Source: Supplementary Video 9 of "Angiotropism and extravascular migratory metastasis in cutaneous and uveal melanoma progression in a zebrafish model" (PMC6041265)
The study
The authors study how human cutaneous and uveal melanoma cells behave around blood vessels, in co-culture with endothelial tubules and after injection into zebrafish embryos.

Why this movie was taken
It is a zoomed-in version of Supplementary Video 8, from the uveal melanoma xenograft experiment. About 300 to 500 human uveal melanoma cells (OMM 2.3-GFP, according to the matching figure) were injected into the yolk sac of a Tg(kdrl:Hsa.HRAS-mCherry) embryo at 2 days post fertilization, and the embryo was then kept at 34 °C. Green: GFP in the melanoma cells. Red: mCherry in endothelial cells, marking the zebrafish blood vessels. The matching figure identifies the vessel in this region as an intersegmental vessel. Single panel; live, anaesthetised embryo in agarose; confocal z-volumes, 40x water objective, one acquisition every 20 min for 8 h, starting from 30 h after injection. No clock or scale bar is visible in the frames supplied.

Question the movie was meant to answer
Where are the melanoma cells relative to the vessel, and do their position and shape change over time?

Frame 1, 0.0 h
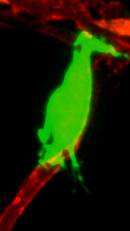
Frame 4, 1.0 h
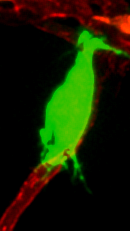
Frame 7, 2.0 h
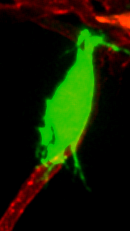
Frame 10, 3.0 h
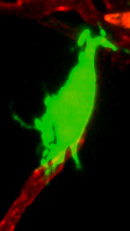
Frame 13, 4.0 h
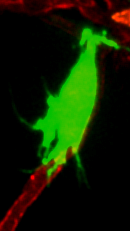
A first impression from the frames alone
The melanoma forms a closed loop at the end of an oblique vessel segment, and the loop's window stretches, opens and shrinks. Frames: a small window in the GFP signal sits at the neck from the start and looks brownish rather than black, so weak mCherry may lie in or behind it. The faint oblique vessel runs into this spot. The window lengthens from about 1.7 to 2.7 h. From 3.0 to 3.7 h the loop's lower limb looks freer, with the gap open to the side. It then closes again and is only a pinhole by 7.7 to 8.0 h. The notes do not describe this structure. Established: pericytes and some perivascular tumour cells wrap processes around vessels. Inference: the melanoma may clasp a vessel branch here and tighten or fill the clasp, giving it a dorsal anchor separate from the collar. In projection, a fold or gap lying over the vessel would look the same.

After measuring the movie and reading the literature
Apparent vessel clasp looks like a forked neck
A small hole at the top of one perivascular uveal melanoma, which looked like a loop gripping a vessel, is more simply a gap between two finger-like processes lying over a vessel junction, although flat projections cannot rule out a loose grip.

The deciding test could not be run: whether a vessel passes through the window needs the original z-stack. Everything below concerns one tumour in one embryo, in projection.

A uveal melanoma micrometastasis lies along an intersegmental vessel, its dorsal neck at the junction with the dorsal longitudinal vessel. The first reader saw a window in the neck, took it for a closed loop at the end of an oblique vessel, and suggested a clasp that tightens.

The dip in GFP is real and its time course is roughly as described. In Video 9 it is clearest at 2.0-2.7 h (25-33 px, 9-11 px tall), leaky before, and small later. It is not closed from the start. In Video 8, a dimmer display of the same recording, the neck is a fork: a bright left finger and a right limb joined by a dim web. Rim depth reaches 20 grey levels in 5 of 25 frames and is below 10 in 12 of 25. The rim in frames 7-9, and again in 24-25, counts against my reading. It is unclipped in Video 9 in frames 7-9, so brightening makes the outline look more solid but does not create it.

The oblique vessel does not end at the window. The red channel of Video 8 shows it continuing into a junction with the intersegmental vessel. The brown tint is real mCherry in frames 1-12: an off-vessel gap of similar green reads 0 in 11 of those 12. Later the control is too dim in green to exclude bleed-through. With a junction in the line of sight, red in a gap needs no clasp.

The window overlies the arm's lower margin in 11 of 11 early frames, which a clasp also predicts. It then lies below the margin in 13 of 14 later frames, by 3 px on average, while staying with the melanoma neck. A tight clasp should travel with its vessel. The shift is small, the edge is extrapolated, the red fades, and window centres were hand-placed, so a loose sliding hold survives.

The gap's floor rises from about 30 to about 50 in Video 8, so overlap or infilling is enough to explain the apparent tightening. Grip and anchoring are untested.

The source paper prints the notch in Fig. 6 without comment and reports cuffing and abluminal protrusions. Melanoma wrapping vessels is known in mice, and gripping protrusions in glioblastoma. What remains new is a small undescribed fork at a vessel junction. No independent movie repeats it. A forked neck over a junction is my preferred account at about 70%; the clasp is unsupported but not excluded.

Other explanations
1. Clasp round the oblique arm (about 10%). For: window over the arm margin in 11 of 11 early frames, real red in frames 1-12, a rim in frames 7-9. Against: the window leaves the arm edge in 13 of 14 later frames, whereas a tight clasp should travel with its vessel; rim depth below 10 in 12 of 25 frames. A loose or sliding clasp is not excluded.
2. Clasp round the ISV top or junction (about 10%). For: the neck overlies the junction. Against: the junction looks wider than the 3-5 px window (seen, width not measured); a process passing out of plane could still do it. Needs the z-stack.
3. Two processes touching as a ring with no vessel inside (about 9%). For: rim in frames 7-9 and 24-25. Against: weak elsewhere, no depth data.
4. Pure noise, compression or clipping (about 1%). Against: the dip persists through the movie, is in two encodings and is printed in Fig. 6.

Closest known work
PMC6041265 (source, opened): nearest. Same tumour; reports cuffing and abluminal protrusions. What is left as new is only the undescribed forked neck and its gap at the vessel junction.
PMC4822155 (passages opened): mouse brain melanoma wrapped around vessels, fine processes, spread along branching vessels; no live loop in the passages read.
PMC8264799 (passages opened): melanoma along vessel trunk and branches in mouse xenografts; no live clasp in the passages read.
PMC4102477 (passages opened): glioblastoma 'flectopodia', 7-30 µm beaded protrusions that bend vessels within 30 min; vessel bending is not shown here.
PMC7012982 (passages opened): review of vessel co-option in glioblastoma; cites both.

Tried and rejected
Oblique segment ends at the loop: rejected. Brown tint is only bleed-through: rejected for frames 1-12, open for frames 13-25. Display clipping alone makes the ring: considered and withdrawn, because the frames 7-9 rim is unclipped in Video 9 and present in Video 8. Template tracking of the arm: jumped 13 px in x at frame 19 with scores 0.72 or lower, replaced by edge fits. Fixed-offset arm-red samples drifted off the vessel and were discarded. Thresholds of 90 or more in Video 8 found almost no ring, but that is too high for its dim display; hole filling was used instead. Hole filling finds the ventrolateral gap in Video 9 (depth 46-128); that positive control was not run in Video 8.

